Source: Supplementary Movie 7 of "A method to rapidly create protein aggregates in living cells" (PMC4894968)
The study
The authors engineer a fluorescent fusion protein whose folding state is controlled by a small cell-permeable ligand, Shield-1 (S1), and film its behaviour in living cells with and without the ligand. The protein is a destabilizing domain derived from human FKBP12, which S1 binds and stabilizes, followed by superfolder GFP.

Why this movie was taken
It covers the early period after S1 removal for a version of the fusion protein carrying an N-terminal nuclear localization signal, stably expressed in HEK293 cells. Cells are grown with S1, which is then withdrawn; the stated method is to add purified FKBP(F36V) protein to the medium to draw S1 out of the cells. Single greyscale panel: the signal is the GFP of the fusion protein. Fluorescence time-lapse, 37 °C and 5% CO2. The printed clock runs from -4 to 95 min over 44 frames (on average about 2.3 min apart); 0 is presumably S1 withdrawal. No scale bar is visible in the first and last frames.

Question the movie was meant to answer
Does the distribution of the nuclear-targeted protein change after the ligand is withdrawn, and if so how and when?

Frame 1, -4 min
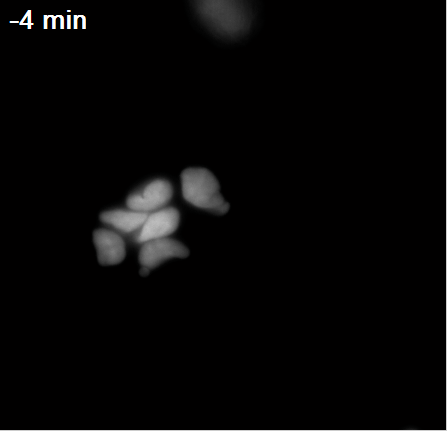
The HEK293 cells make a fusion protein whose FKBP12-derived domain stays folded only while Shield-1 occupies its binding pocket; the N-terminal localization signal engages importins, which carry the protein through nuclear pores and concentrate it in the nucleus. Superfolder GFP folds robustly by itself, so it should keep reporting where the protein is even if its partner domain unfolds. Withdrawing the ligand, with extracellular FKBP(F36V) soaking up S1 as it diffuses out, should make many already-made molecules lose their fold almost together. The nucleus then faces a sudden load of misfolded protein, which chaperones could hold, proteasomes could degrade (the usual fate of destabilizing domains in other work), or which could aggregate, inside the nucleus or elsewhere.

Four minutes before withdrawal, the protein is apparently soluble and nuclear. Six neighbouring cells show smooth, sharply bounded GFP filling compact bodies, with almost none in the surrounding cytoplasm and no distinct foci. I take these to be nuclei, though no DNA marker confirms it. Several are indented or lobed, and two carry small buds, probably nuclear blebs or micronuclei, a common irregularity in this line. Brightness differs modestly between cells, probably reflecting expression level, so each nucleus is its own best baseline.

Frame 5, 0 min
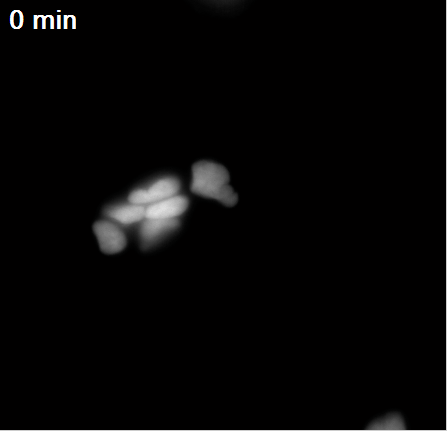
The fusion protein stays soluble and nuclear right up to withdrawal, as expected while Shield-1 still fills its binding pocket. In every nucleus that can be judged, GFP remains smooth, with no foci and no clear spill into the cytoplasm, so this is a good folded-state baseline.

What moves is the cells. Between -2 and -1 min the clustered nuclei abruptly draw closer together, the middle ones flatten into narrower profiles, and the lowest one loses its sharp edge and its small bud. The cells are probably reacting to the handling that removes the ligand: in the authors' longer film of these cells, nuclei crowd together just as suddenly a few minutes before the marked withdrawal, while cells kept in S1 throughout do not. Crowding therefore precedes any visible aggregation and is no sign of misfolding. The lowest nucleus has probably risen or sunk out of focus, so its blurred rim should not be read as protein leaking out. The slight brightening of the central nuclei fits thicker or overlapping nuclei better than new synthesis, since the total GFP of the cluster does not rise. Distant nuclei shifting the same way suggest that some of the displacement is field drift.

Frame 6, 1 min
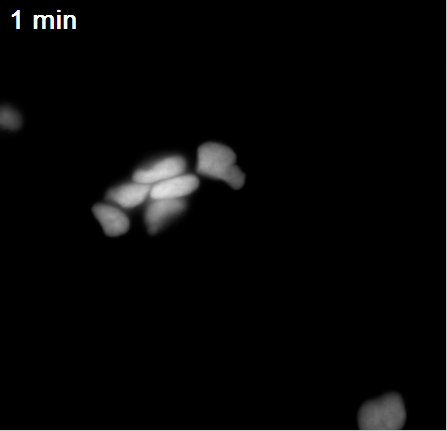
The fusion protein has not visibly responded one minute into withdrawal: GFP remains smooth and confined to the nuclei, with no foci, no cytoplasmic spill and no general dimming. Losing the fold takes several steps. Shield-1 must dissociate, cross the membranes and be captured by FKBP(F36V) outside, while vacant domains inside the cell can rebind it on the way. Most molecules are therefore probably still liganded, though early unfolding that leaves the protein soluble would be invisible here.

The nuclei brighten together by roughly a tenth in this single minute, well-separated ones included. That is too fast and too uniform for new protein, so it probably comes from the medium change or a focus shift. The lowest nucleus regains much of its outline, supporting the focus explanation over leakage. The clustered nuclei also separate slightly, and the central one lengthens, so the earlier crowding looks at least partly reversible. The whole group and a distant nucleus shift together, bringing more cells into view, which is field displacement rather than migration.

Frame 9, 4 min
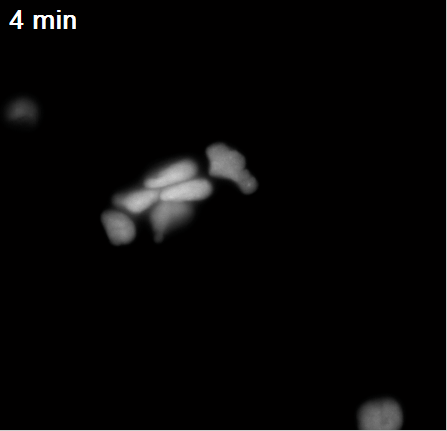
The fusion protein may be starting to condense within four minutes of withdrawal. In the lobed nucleus beside the cluster, a pinpoint focus appears in the small lobe and a fainter one near the edge of the main body, where GFP was smooth a minute earlier. If real, these are probably the first clusters of molecules that lost Shield-1, unfolded and stuck together through exposed hydrophobic surfaces, with superfolder GFP still fluorescent. This nucleus also sharpens and narrows at the same moment, so a better focal plane could have revealed small spots already there; they need to persist and multiply.

Most protein remains diffuse and nuclear. The other nuclei show no convincing foci, no GFP spills clearly into the cytoplasm, and no loss stands out enough to indicate degradation. The lowest nucleus's small bud is distinct again while its main body stays blurred, so the bud was never lost, and different parts of this nucleus probably lie at different heights.

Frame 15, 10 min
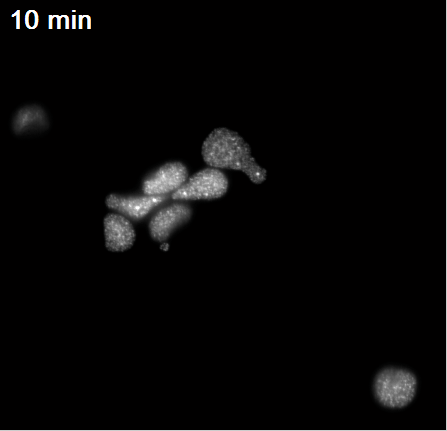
The fusion protein is now aggregating inside every nucleus that is in adequate focus, so the foci suspected at 4 minutes were real: the one in the small lobe persists and brightens. At 5 minutes a few bright foci stand out and fine speckling begins in the lobed, triangular and round nuclei; it reaches the others within a minute or two and gains contrast steadily until 10. This near-synchrony fits S1 falling below the level needed to keep the domains folded, with exposed hydrophobic surfaces driving assembly at many sites at once. The few larger foci keep their places and grow, probably by capturing unfolded molecules or small clusters.

The oval and lowest nuclei seem to lag, but the oval one is compact and hazy, which hides fine specks, and the lowest comes into focus late. The lowest nucleus's bud speckles separately and now looks detached, so it may be a micronucleus, though a thin bridge could be invisible.

GFP stays within the nuclear outlines, with no cytoplasmic foci. The lobed nucleus dims between its specks, consistent with depletion of soluble protein, but it also broadens by about a third while its total GFP holds steady. Protein is therefore being spread and rearranged, with no sign yet of degradation.

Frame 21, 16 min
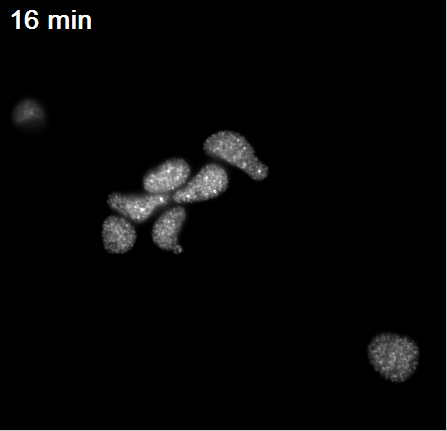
The fusion protein keeps condensing inside the nuclei, but the change is now gradual. Specks in most in-focus nuclei stand out more against the diffuse GFP, yet remain numerous and small instead of merging into a few large bodies. Many sites have probably nucleated and are now competing for the remaining unfolded protein, while crowded chromatin may keep them apart; continuing S1 loss could still feed them. GFP remains nuclear, with no clear cytoplasmic foci, so neither export nor cytoplasmic aggregation is evident.

The distant nucleus travels toward the cluster, which barely moves. It covers more than half its own diameter in six minutes, quick for crawling, so the cell may be pulling its nucleus along as it retracts or respreads; without a label for the cell body the two cannot be separated. This nucleus broadens and dims as its specks sharpen, but its total GFP is unchanged, so it is flattening without losing protein. The lobed nucleus brightens again as it narrows abruptly in the last minute, so its earlier dimming was largely geometric. The lowest nucleus now tapers into its bud, making a nuclear bleb with a previously unseen bridge likelier than a detached micronucleus, though overlap could mimic this.

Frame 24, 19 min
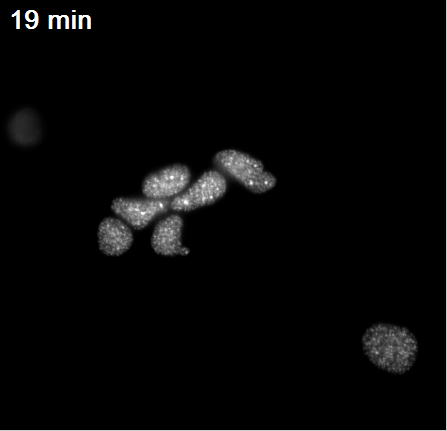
The fusion protein keeps assembling inside the nuclei, but growth is now concentrated in a few established foci. Over these three minutes the focus at the tapered end of the central nucleus brightens, as does one beside the notch of the lobed nucleus, while the fine speckling barely changes. These foci are probably capturing unfolded molecules or small clusters, although a small focus shift could sharpen individual spots. No large inclusion forms, and GFP remains nuclear without clear cytoplasmic foci.

The main foci keep roughly the same positions within their nuclei even as the lobed nucleus narrows into a rod by 17 minutes and then regains its notch. Something, probably surrounding chromatin, restricts their movement. This nucleus's blurred side suggests that it is also tilting. The lowest nucleus's speckled bud swings outward on a visible neck, further favouring a bleb. The nucleus near the field's edge fades into a smooth blur, so it cannot be read as losing its aggregates.

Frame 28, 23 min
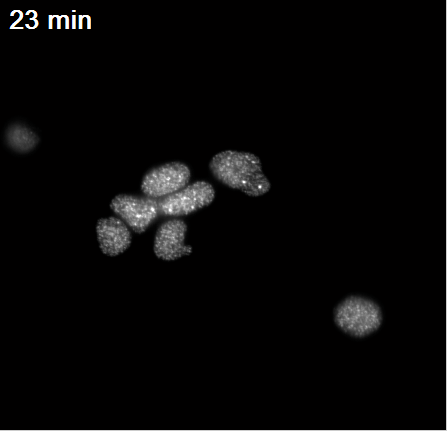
The fusion protein stays aggregated inside the nuclei, and the established foci stand out most clearly in the lobed nucleus. The two in its small lobe become brighter and more compact relative to their surroundings, while the GFP between them darkens into a faint, streaky mesh. The whole nucleus broadens by about a fifth with its total GFP unchanged, so thinning of the lobe is the simplest reason for the darkening; capture of soluble protein by the foci could add to it. Chromatin or folds in the nuclear envelope may shape the streaks.

Growth of single foci is not uniform: the bright focus at the tapered end of the central nucleus fades as that nucleus turns and its tip blurs, so its earlier brightening may have been partly a focus effect.

The distant cell keeps moving toward the cluster. Its nucleus becomes smaller, rounder and brighter while its specks soften, reversing its earlier dimming. Its total GFP stays constant, so the nucleus is rounding and thickening; its aggregates need not be dissolving, and no new synthesis is required. The lowest nucleus draws its speckled bud closer, as expected of a tethered bleb. No cytoplasmic foci are evident.

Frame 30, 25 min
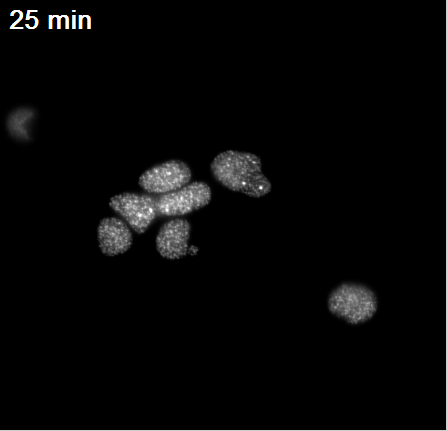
The fusion protein holds its aggregated state over these two minutes: the nuclei keep their many fine specks, and the two dominant foci in the lobed nucleus persist in place within its dim, streaky small lobe. The lobe's darkening therefore was not a brief flicker, and it lasts as long as the nucleus stays broad, as thinning would predict. No foci appear outside the nuclei, and the main foci grow little, so assembly is probably now slow compared with the burst before 10 minutes.

The nuclei themselves change faster. The distant one keeps approaching the cluster while its size and brightness hold almost steady. The lowest nucleus's speckled bud swings out until only a very narrow contact remains; a thin bridge is still likely, but separation cannot be excluded. The nucleus near the field's edge becomes a crescent, probably by indenting or tilting, and stays too blurred to judge its aggregates.

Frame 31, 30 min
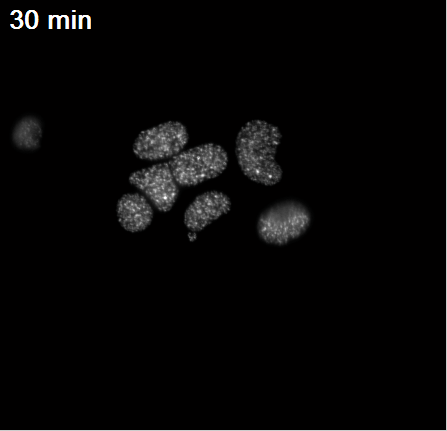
The crowded cells respread in this five-minute gap: the clustered nuclei move apart and most broaden by about a fifth or more, undoing the compaction that came with handling. The fusion protein stays aggregated as numerous intranuclear specks, which in the same step stand out against a darker diffuse background. Flattening brings more of each nucleus into focus and clears the haze between neighbours, so most of this sharpening is probably optical, although more soluble protein may also have joined aggregates. The nuclei also carry somewhat less total GFP than at 25 minutes, which focus, bleaching or degradation could each explain.

The lobed nucleus bends into a kidney shape, yet its two dominant foci stay side by side in the same end, so they are probably still held by surrounding chromatin. Its small lobe is no longer darker than the main body, as expected if the earlier contrast came from thinning. No large inclusion or cytoplasmic focus appears.

The distant cell closes most of its gap to the cluster, moving about two nuclear diameters in five minutes, much faster than before. Half its nucleus is blurred, probably tilted out of focus, and its streaked specks suggest movement during exposure. The lowest nucleus elongates and turns with its speckled bud still beside it, favouring a tether, though no bridge is clearly visible.

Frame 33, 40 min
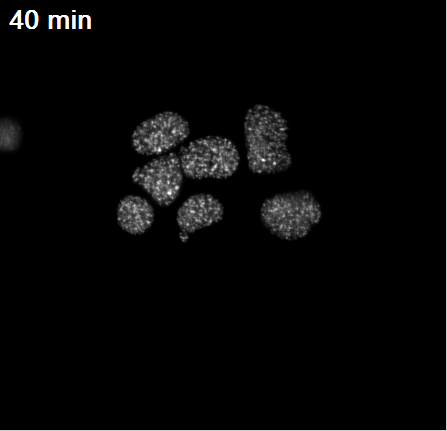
The fusion protein stays aggregated inside the nuclei, and the pattern sharpens further: some specks become brighter and better separated from the diffuse GFP, but no nucleus gathers them into one large inclusion. The triangular nucleus shows this best. By 35 minutes a second bright focus stands beside its established one, and both persist at 40, probably by capturing remaining unfolded protein or small clusters, though focus may contribute. Total GFP in the cluster recovers about half of the loss seen at 30 minutes, so much of that dip was optical and need not mean clearance. The central nucleus's brightest spots do not hold steady; by 40 minutes they give way to short streaks beside a dark patch, perhaps a nucleolus excluding the protein, as that nucleus turns and widens.

The lobed nucleus straightens from a kidney into a bar while its two foci stay paired and draw slightly closer, so they are restrained within the nucleus but not rigidly fixed; tilting could also foreshorten the gap. The distant cell stops closing on the cluster; its nucleus flattens into focus and shows specks almost throughout, so its earlier smooth half had not escaped aggregation. The lowest nucleus's bud now meets its tapered end, supporting a tether. No cytoplasmic foci are evident.

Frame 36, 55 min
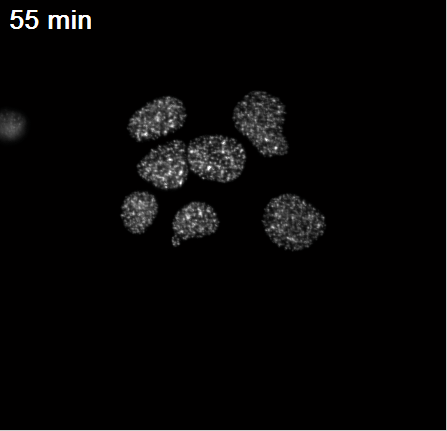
The fusion protein stays trapped in intranuclear aggregates, whose contrast keeps rising while most specks stay about the same size. The central nucleus shows this best: by 50 minutes a compact bright focus stands near its lower edge, and it persists at 55, while darker gaps open between the surrounding specks. Remaining unfolded molecules or small clusters are probably joining aggregates, though this nucleus also rounds and broadens, so thinning may help. The earlier dark patch does not persist as one distinct void, which weakens the nucleolus reading.

The lobed nucleus widens at one end and tapers at the other, yet its paired foci keep nearly the same spacing, still consistent with confinement. The budded nucleus is briefly notched deeply at 45 minutes and recovers by 50 with its speckled bud attached, so the envelope deforms reversibly, probably under cytoskeletal or neighbour forces. The distant nucleus now shows specks throughout as its last blurred rim comes into focus. No cytoplasmic foci appear and total GFP is steady from 40 to 55 minutes, so clearance, if under way, is slow.

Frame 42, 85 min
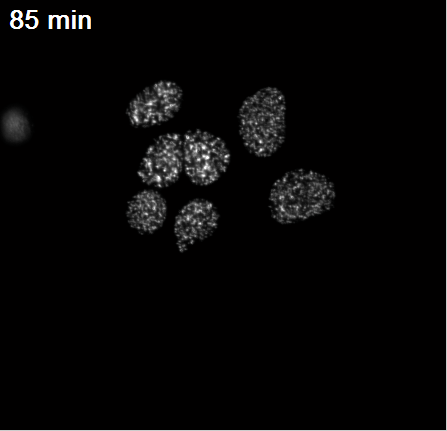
The fusion protein stays in intranuclear aggregates, and coarsening is now clearly uneven between cells. The triangular and oval nuclei gather GFP into thicker specks and short clumps from about 75 minutes, with the central one following by 80 to 85; their grain becomes roughly a fifth wider than in the lobed and round nuclei, which keep finer speckling, as the distant one does. The coarser nuclei have the most GFP per area, although the lobed and distant ones hold as much in total. A higher local concentration of unfolded protein probably lets aggregates meet and grow. The central nucleus narrows as well, so thickening or focus may add to its brightness.

The central nucleus's compact focus fades by about 70 minutes as it reshapes, perhaps moving out of focus, though dispersal is possible. The lobed nucleus's paired foci both remain, one dimming briefly around 70, and lie closer together as the nucleus smooths into an oval.

All the nuclei dim together by about 15% around 65 to 70 minutes and then partly recover. That shared, reversible dip is probably optical and should not be read as clearance. The budded nucleus extends a speckled neck into its bud from 70 minutes, strong support for a bleb. GFP remains nuclear, so neither export nor rapid clearance is evident.

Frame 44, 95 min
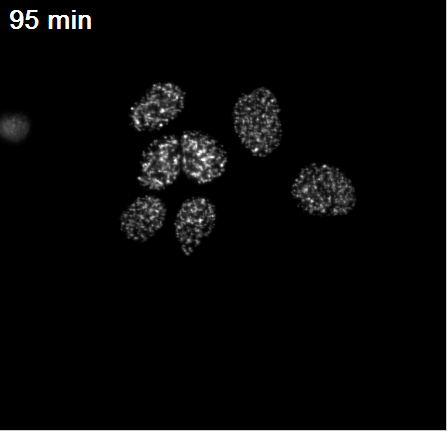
The fusion protein ends the movie as many separate intranuclear aggregates, still without one large inclusion, clear cytoplasmic foci or wholesale GFP loss. Coarsening stays uneven. In the two abutting nuclei, thick clumps rearrange into streaks and short chains without clearly growing, while in the lobed nucleus the lower of the paired foci outlasts the upper, which fades by 95. The lower one varied in brightness before, so this may be focus as much as further capture of protein. Crowded chromatin probably still limits fusion of aggregates.

The budded nucleus draws its bud into a broad, speckled taper continuous with the main body, so it is almost certainly a bleb. The distant cell steadily moves away from the cluster, so its earlier approach was not lasting; a dark line across its nucleus is probably an envelope fold. This movement and the round nucleus's elongation argue against acute collapse of the cells.

Withdrawal is thus followed by a change in the protein's distribution within nuclei, mostly within about 10 minutes, and then by slow reorganisation. The nuclei end with roughly a tenth less GFP than at 10 minutes, which focus or bleaching could explain, so modest degradation is neither shown nor excluded.

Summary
Shield-1 keeps the FKBP12-derived domain folded, while the localization signal carries the fusion protein into the nucleus. Before withdrawal (-4 to 0 min), GFP was smooth and nuclear, as expected of soluble protein. Withdrawal presumably emptied the binding pockets, exposing hydrophobic surfaces that drove self-assembly, while superfolder GFP stayed fluorescent.

Possible first foci appeared in the lobed nucleus at 4 min. Fine specks began in several nuclei at 5 min and were present in every adequately focused nucleus by 10 min, while total nuclear GFP held steady, so protein was rearranged before any was visibly lost. Contrast then rose slowly to about 25 min and jumped between 25 and 30 min, when the cells respread and their nuclei flattened into focus; that jump is probably largely optical. Up to 55 min the specks gained contrast but hardly widened. From 75 to 85 min some nuclei formed thick clumps and chains while others stayed finely speckled, and this difference lasted to 95 min. No nucleus formed a single large inclusion. The cells kept moving and reshaping their nuclei, so they had not collapsed acutely.

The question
Yes: the protein changes from diffuse to many small foci, while staying in the nucleus. The frames from 5 to 10 min show the main transition; comparing -4, 23, 40 and 95 min shows its persistence, and 55 against 85 min its slow coarsening. No clear cytoplasmic foci or export appeared, although the black background would hide faint diffuse cytoplasmic GFP.

The movie answers clearly whether and how the distribution changes, but less exactly when it starts, because the 4-min foci coincided with sharper focus and the companion film of these cells shows first specks nearer 8 min. That it depends on ligand loss is supported by another companion film: nuclei kept in S1 stay smooth for over 13 hours. The movie cannot show that the domain is unfolded. It also cannot exclude modest degradation: GFP ended about a tenth below its 10-min level, but all nuclei dimmed and partly recovered together at 65 to 85 min, so focus, illumination and bleaching prevent measurement. In other work with the related agDD-GFP protein, aggregates are amorphous and proteasomes remove them over hours, less completely when the load is high (PMC11648907).

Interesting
Coarsening differs between neighbouring nuclei. The coarser ones had more GFP per area but not always more in total, suggesting that local concentration controls aggregate growth; chaperone capacity could also differ. In the longer companion film the dimmest nucleus stays almost smooth for hours while brighter neighbours form clumps, which fits. Fairly sure of the difference, moderately of the cause. Test by sorting cells by GFP level, imaging in three dimensions and varying Hsp70 activity.

The lobed nucleus's small lobe held two bright foci from early on, both persisting to about 90 min while the distance between them roughly halved. They may mark a favoured assembly site, such as a PML body or nucleolar edge, or simply chance early nucleation; the closing gap could be slow movement or foreshortening as the nucleus reshaped. The foci are convincing, a special site is a guess. Test with PML and nucleolar markers, and photobleach foci to measure exchange.

The clustered nuclei compacted abruptly just before withdrawal, then broadened and spread apart from 30 min. The companion withdrawal film shows the same compaction before its marked withdrawal, and respreading by about 80 to 100 min; cells left in S1 show no such compaction. Recovery from handling is therefore likelier than a response to misfolded protein, but by 55 min most nuclei covered clearly more area than at the start, so flattening beyond recovery is possible. Test with a mock medium change, FKBP(F36V) plus excess Shield-1, and volume imaging with a membrane marker.

